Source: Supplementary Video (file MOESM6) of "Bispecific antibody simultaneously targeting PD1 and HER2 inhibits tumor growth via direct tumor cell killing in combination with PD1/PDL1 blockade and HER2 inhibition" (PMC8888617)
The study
The authors built a bispecific antibody, a trastuzumab IgG (anti-HER2) with anti-PD1 scFvs (from antibody 609A) fused to its heavy chains, and test its binding, signalling blockade and antitumour activity in human cell assays and in mice.

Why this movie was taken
It appears to be the time-lapse companion to the immunofluorescence experiment mixing stimulated, PD1-overexpressing Jurkat T cells with HER2-overexpressing N87 gastric cancer cells. Green: Alexa Fluor 488-conjugated antibody bound to PD1 on T cells. Orange-red: Alexa Fluor 546-conjugated anti-HER2 antibody (19H6-Hu) on N87 cells. The two conditions used were 488-labelled bispecific antibody, or 488-labelled 609A with trastuzumab; the file is not labelled, but it is probably the bispecific condition. Single merged-colour panel showing two green cells and one orange cell. Time interval, scale and the exact imaging set-up for the movie are not given.

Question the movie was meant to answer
How do the T cells and the tumour cell behave relative to each other over time, and how is the PD1 label distributed on the T cells?

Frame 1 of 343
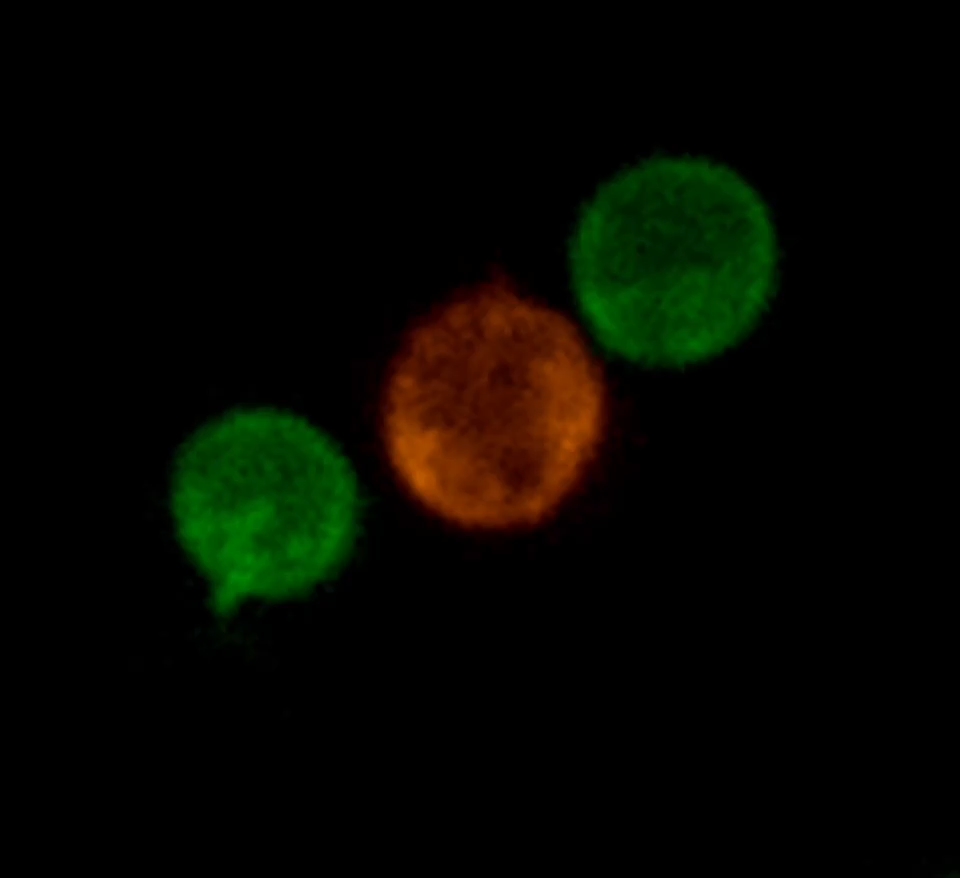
Two PD1-overexpressing Jurkat T cells flank one HER2-rich N87 gastric cancer cell, and none has yet formed a visible synapse. PD1 is an inhibitory receptor: on engaging PD-L1 it recruits phosphatases such as SHP2, which dampen T-cell receptor and CD28 signalling. HER2 is a growth-promoting receptor that marks the tumour cell here. A bispecific antibody could hold both at once, blocking PD1 while tethering the T cell to its target. If this is the bispecific condition, such bridges should help cells stay together and might gather PD1 at the contact, since receptors diffuse in the membrane and become trapped where they bind across the gap.

For now, one T cell lies against or almost against the tumour cell, yet both stay round, with no flattened interface and no PD1 enrichment there. The other T cell is separated by a gap and is mildly polarised: its PD1 label is stronger on the side facing away from the tumour cell, where it extends a short, uropod-like protrusion. Label across each T-cell body could be surface signal from a thick optical section or internalised antibody. HER2 is uneven around the N87 cell, brightest on the side facing the separated T cell, at about 1.5 times the typical rim. Since these two cells do not touch, bridging cannot have made this patch.

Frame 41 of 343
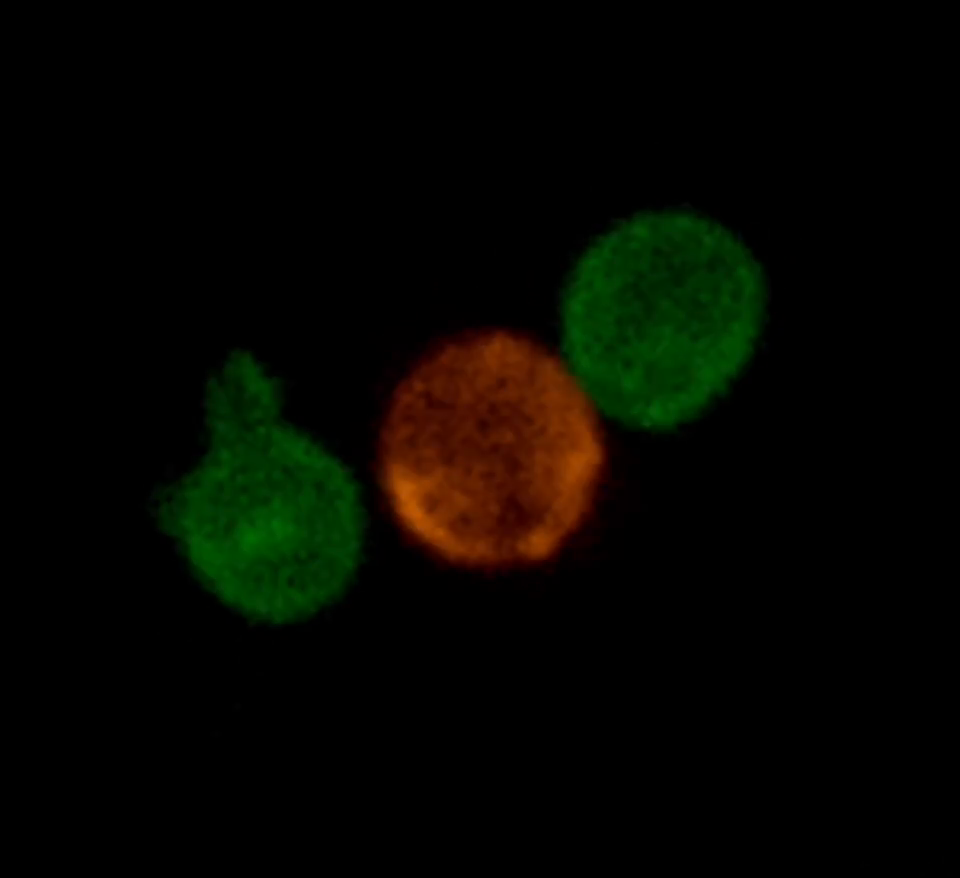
The unattached T cell is remodelling its cortex and probing its surroundings, while the other T cell settles into firmer contact with the tumour cell. The unattached cell withdraws its earlier protrusion, briefly becomes rounder, then pushes out a broad lobe and a smaller one on other sides. Neither points directly at the N87 cell, and the gap remains. This shifting makes a stable uropod, my earlier suggestion, less likely; actin-driven protrusions or pressure-driven blebs fit better, though the movie holds each image for several frames, so their speed cannot be judged.

The other T cell now abuts the tumour cell along a short, slightly flattened interface, consistent with adhesion. Antibody bridges could contribute, but ordinary adhesion molecules could do the same. PD1 has not gathered there. PD1 label over the unattached cell drops by about a quarter as its lobes spread, but hardly changes over the attached one. Bleaching should dim both, so a focus change, or label spreading into the lobes, fits better. HER2 also shows no clear enrichment at the contact.

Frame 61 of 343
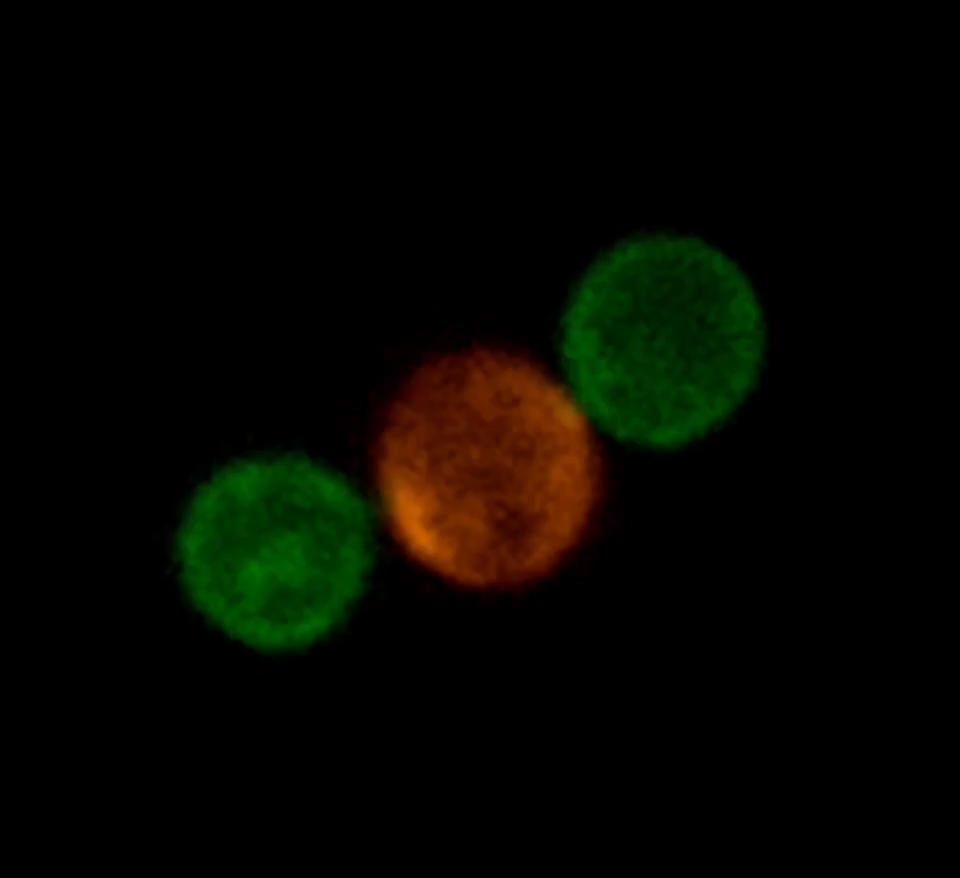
The free T cell has pulled in both protrusions and now makes, or nearly makes, a first narrow contact with the tumour cell. It rounds up early, as expected when actomyosin tension in the cortex draws membrane back. A small PD1-rich spot then appears on the side facing the N87 cell, with faint signal in the gap, and by the end the gap has almost closed. The spot does not persist as a distinct focus, so it may have been a short membrane contact rather than lasting PD1 capture. Faint PD1 signal at the tumour edge could be bridging antibody or simply blur from both cells.

This T cell's label brightens, then resolves into a rim and an inner patch. That supports surface PD1 plus possibly internalised antibody, although a focus shift would also change this view. The other T cell stays attached but rounder, without a spreading synapse. HER2 is strongest near the approaching T cell, but this patch was already there, so contact need not have caused it.

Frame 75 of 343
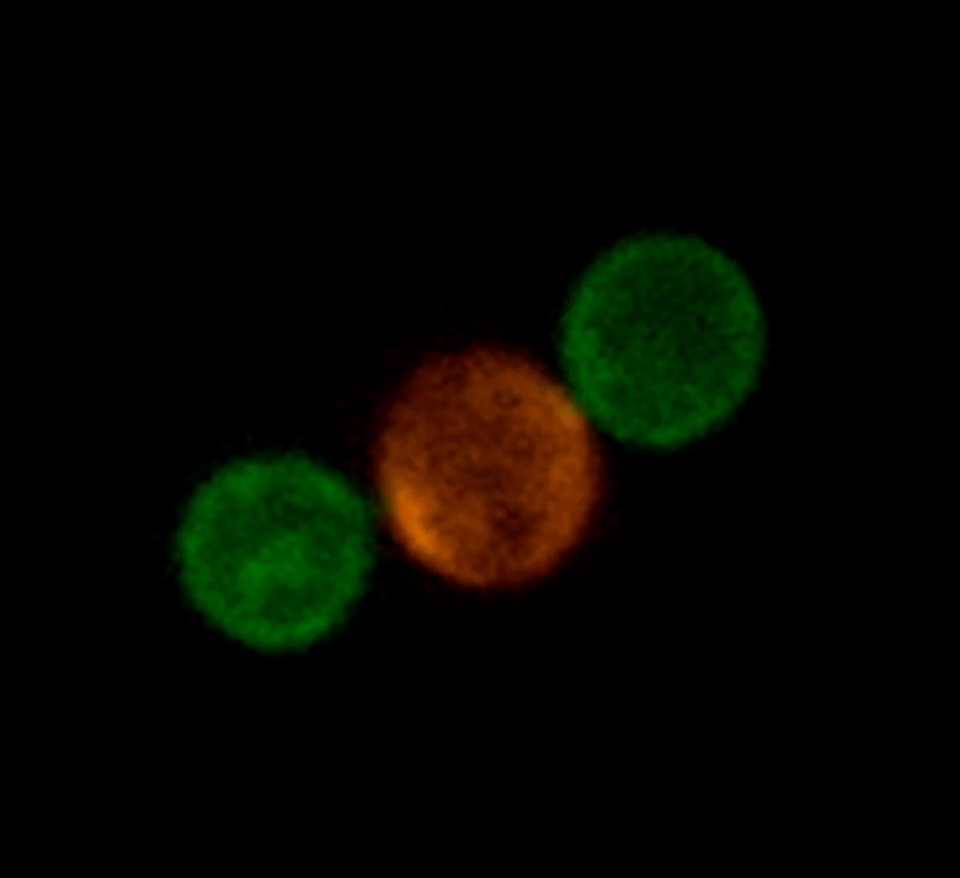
The three cells do not visibly change here: neither T cell spreads on the N87 cell, detaches or redistributes its PD1, and the tumour cell's HER2 pattern stays the same. Because the movie holds each acquired image for several frames, this is probably a single time point repeated, so the stillness cannot be taken as evidence that the contacts are stable or that cortical activity has stopped.

The held view does show weak PD1-antibody signal overlapping the HER2-labelled tumour edge beside both T cells, not only the newly approaching one. That would fit a little bispecific antibody bridging PD1 to HER2 at each contact, but blur where two labelled membranes meet would look the same. Neither T cell has concentrated most of its PD1 there, so any bridging has not yet produced a clear receptor cluster or a broad, synapse-like interface.

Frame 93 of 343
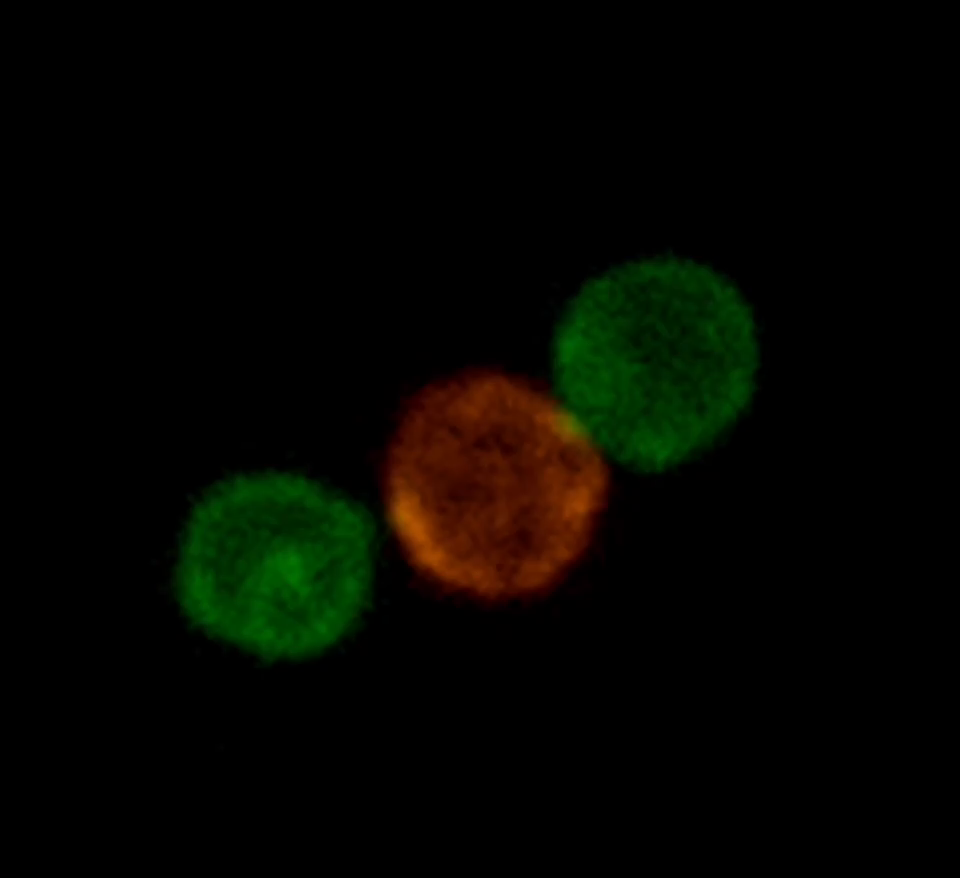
The attached T cell is now enlarging its contact with the N87 cell: their facing membranes flatten against each other over a longer stretch, and a small zone of overlapping PD1-antibody and HER2 signal strengthens there in two steps. This is the first local sign that fits bispecific antibody bridging PD1 to HER2, each bridge holding the membranes close enough for more to form. Two labelled membranes pressed or tilted over each other would also overlap, so it is not proof. PD1 label also becomes stronger over the tumour-facing half of this T cell and weaker on its far side, but this broad shift, perhaps partly from focus, is not a tight synaptic cluster.

The other T cell turns angular and keeps its inner patch, while a thin dark gap reopens beside the tumour cell. Its earlier contact was therefore probably brief or incomplete. HER2 dims overall without gathering clearly at the growing interface.

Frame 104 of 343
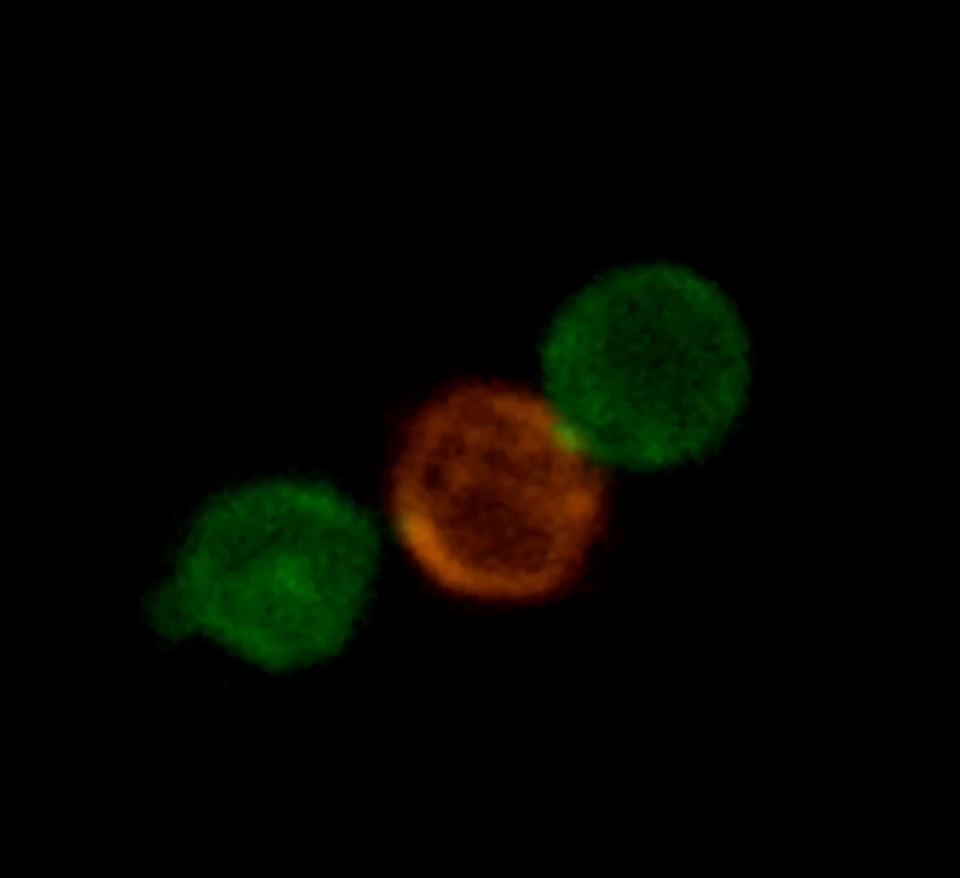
The attached T cell now concentrates PD1 antibody label into a compact spot at its contact with the N87 cell. The spot grows brighter and more PD1-rich while the rest of this T cell dims, so bleaching or a general focus change alone would not explain it. Local trapping of PD1 by bispecific bridges to HER2 fits better, although a membrane fold could look similar. HER2 does not visibly cluster there, perhaps because it is abundant enough to capture PD1 without rearranging. The T cell's broader tumour-facing bias weakens, so it was probably partly focus.

The free T cell pushes out a faint, rounded bulge on its far side, resembling a pressure-driven bleb, while the gap to the tumour cell remains. Even so, weak PD1 label on the tumour edge facing it persists and strengthens. Neighbouring parts of the same HER2 patch are as bright but carry almost none, so spectral overlap is unlikely, and the rest of the tumour surface carries none, so antibody is not coating the whole cell. Antibody or membrane left behind by the earlier touch is possible, as is a thin or out-of-focus contact.

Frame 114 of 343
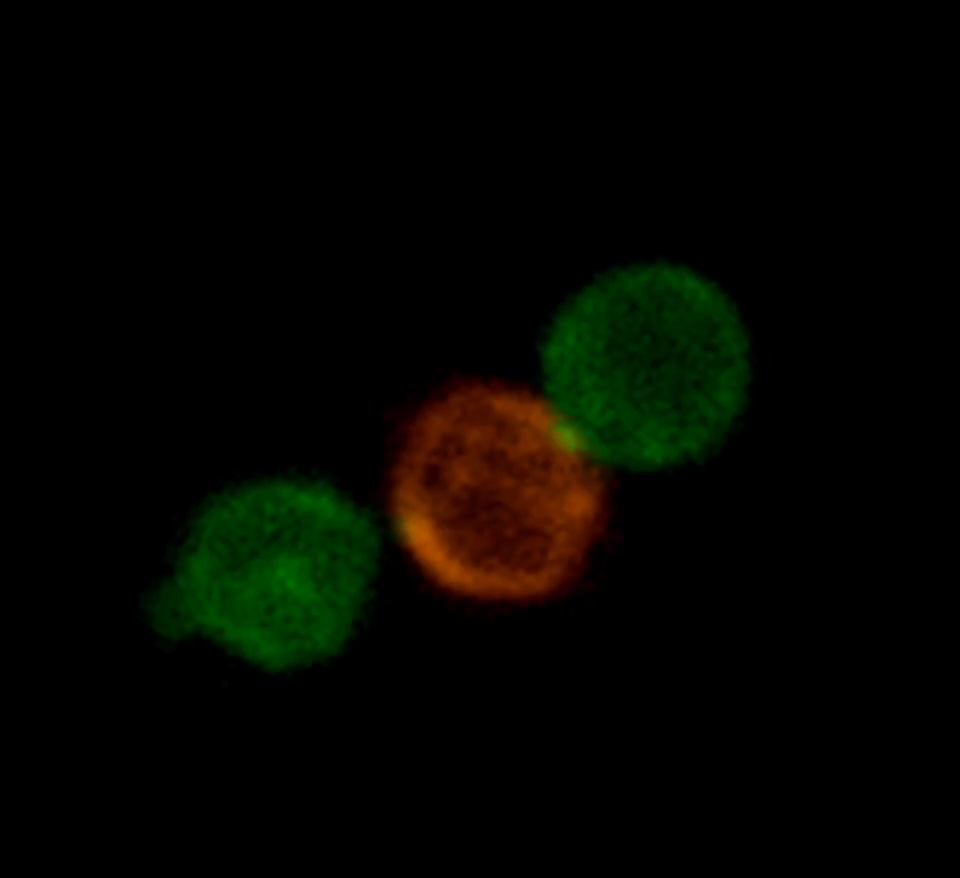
The three cells do not visibly change over this interval. The attached T cell keeps its compact PD1-rich spot against the N87 cell, the free T cell keeps its far-side bulge and the gap, and the tumour cell's HER2 pattern stays the same. This is probably one acquired image held again, so it does not show that the PD1 cluster is stable or that the bulge has stopped growing or retracting.

The held view shows that the spot fills only part of the attached T cell's contact and overlaps the tumour cell's HER2-labelled edge, while most PD1 label remains spread over the T cell. If bispecific bridges are trapping PD1, they are probably doing so only where the membranes come closest. A small membrane fold or tilted overlap would still look similar.

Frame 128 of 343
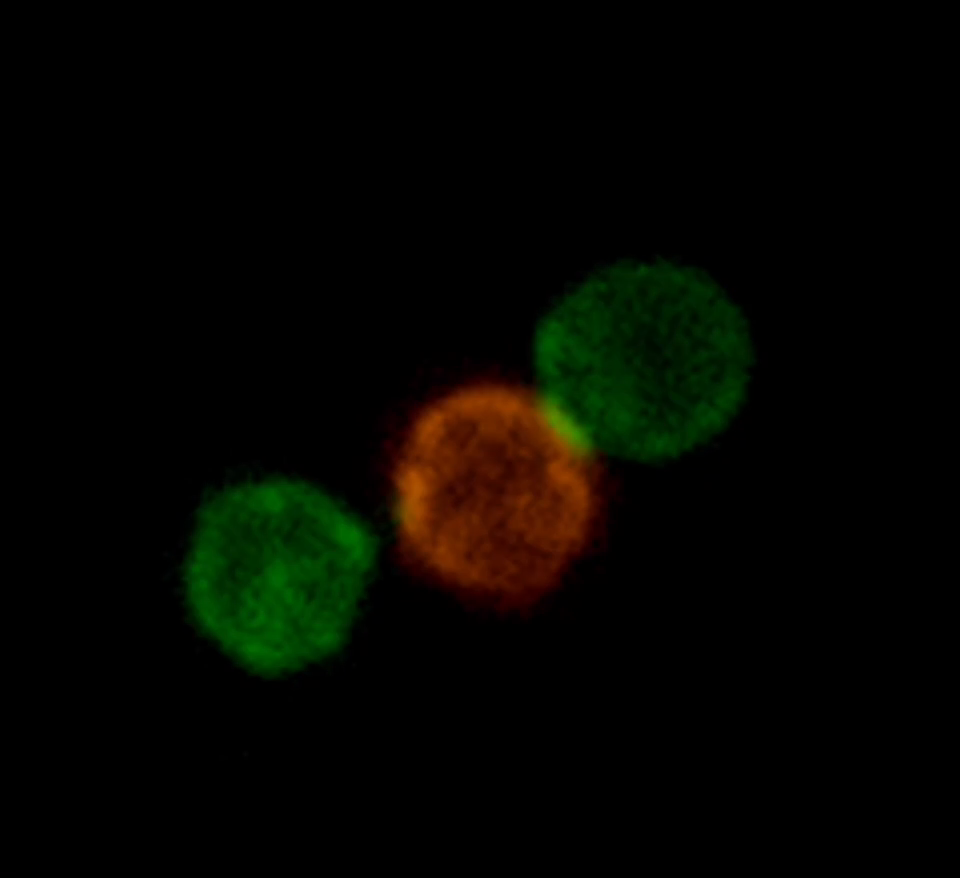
The attached T cell has extended its compact PD1 spot into a continuous band along the flattened contact with the N87 cell. The band is brighter and longer, while label over the T cell's centre and far side weakens, so PD1 is increasingly biased toward the interface. This fits a zipper-like process: bispecific bridges hold the membranes close, and PD1 diffusing into the zone is trapped by abundant HER2. The band makes a small isolated fold less likely, but a steeper view of two apposed membranes could still contribute. It is not evidence of T-cell activation.

The free T cell has lost its far-side bulge, as expected if cortical actomyosin retracted a bleb, and shows a PD1-rich patch on its tumour-facing side without closing the gap. The tumour cell's lower HER2 crescent fades and its interior looks more filled, probably from rotation or focus. Weak PD1 label still sits on the tumour edge facing the free T cell, undiminished with the gap open, which fits carried-over antibody or membrane, or a tether too thin to see. All this appears in one step, then holds.

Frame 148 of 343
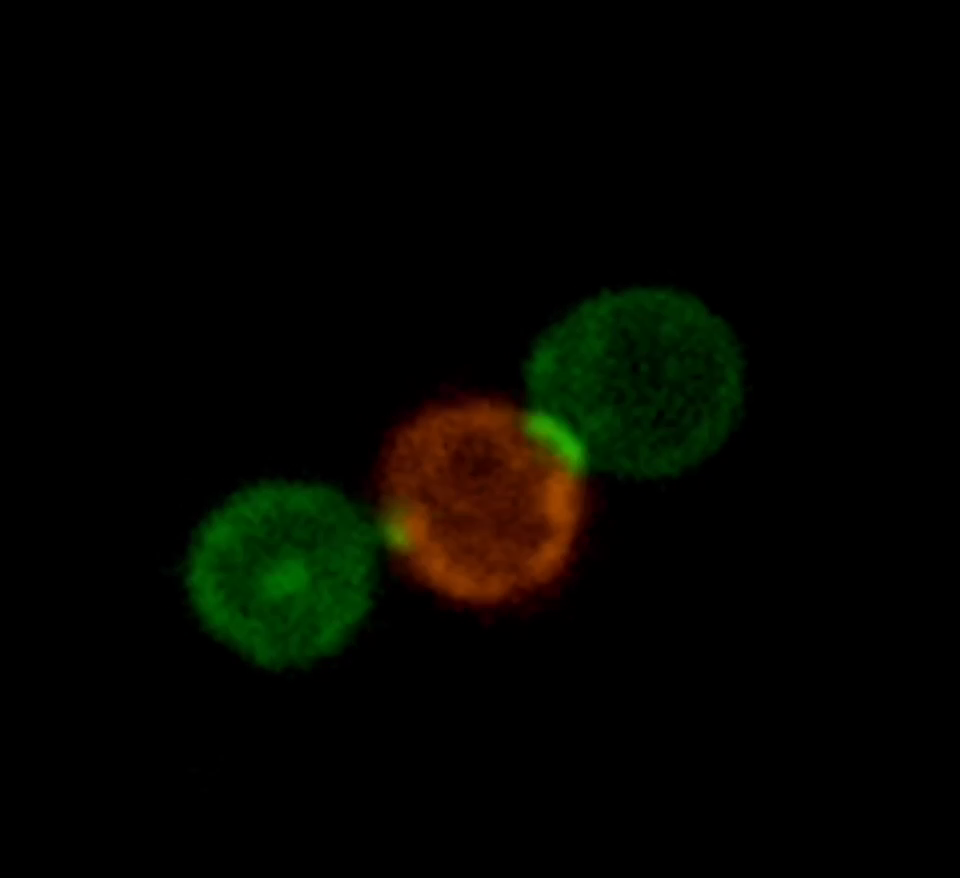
Both T cells now gather PD1 label at the N87 cell, the attached one much more strongly. Its band first holds, then becomes a bright, curved cap lining the tumour surface while label over the rest of this T cell stays low. Its growth against a dim cell body strengthens the case that bispecific bridges to HER2 trap diffusing PD1, although active receptor transport could also contribute. HER2 does not visibly concentrate in the cap.

The free T cell closes most of its gap in one step, as the weak PD1 label on the facing tumour edge becomes a compact spot about three times brighter and a pointed protrusion extends from the T cell's far side. It then retracts the protrusion and rounds up, probably through cortical contraction, but the spot remains, though dimmer. The brightest HER2 patch lies to one side of this spot, so the label is not following HER2 brightness. The spot sits slightly apart from the main T-cell body, with faint label between them, suggesting a thin membrane tether or transferred membrane rather than a broad contact.

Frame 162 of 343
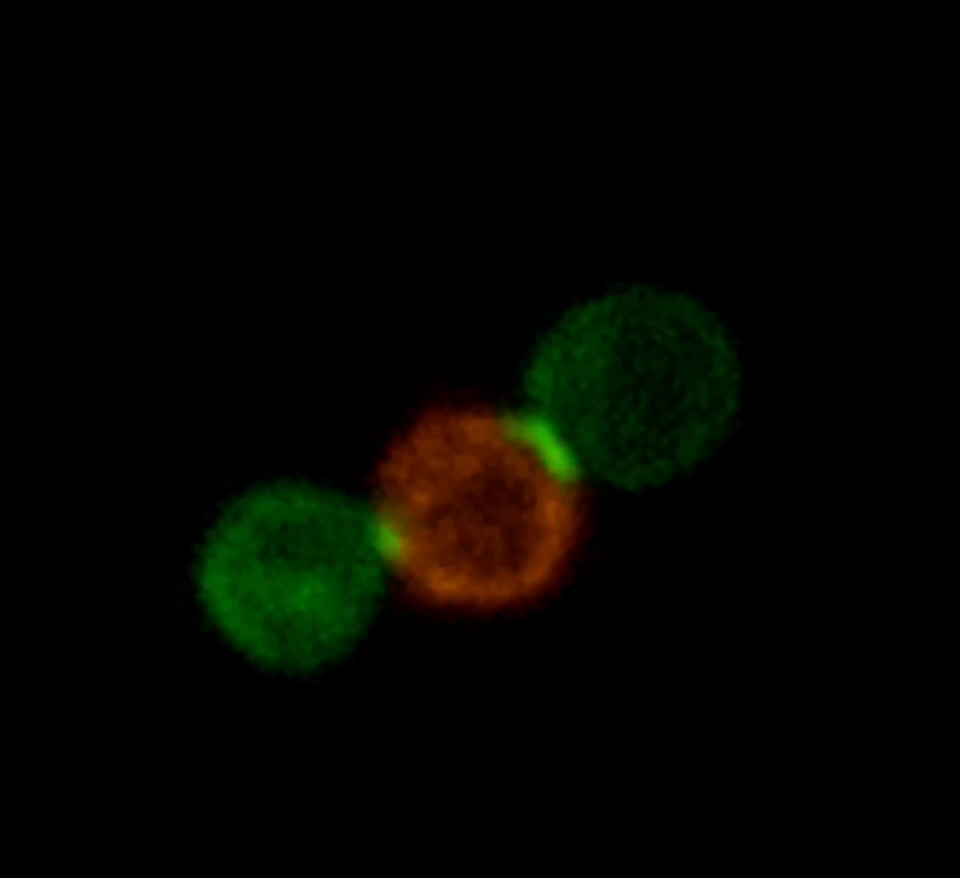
The second T cell now closes the remaining gap and joins the N87 cell directly, in one step after a held image. Its body moves up to the tumour cell, and the PD1-rich spot that sat slightly apart brightens and becomes continuous with its edge. A short tether drawn in, by cortical contraction or by new bridges forming outward from the first touch, would explain this; a detached membrane fragment is now less likely. The contact stays narrow, and its inner patch spreads into a diffuse zone, probably through a focus change or rotation.

The first T cell keeps its bright PD1 band, now straighter and with a fainter extension along the tumour surface, while its body dims further. This fits continued trapping of PD1 at HER2, although bleaching could also dim the body. The strong HER2 patches beside both contacts fade, so PD1 accumulation still has no matching HER2 cluster; partial masking by the overlapping PD1 signal is possible.

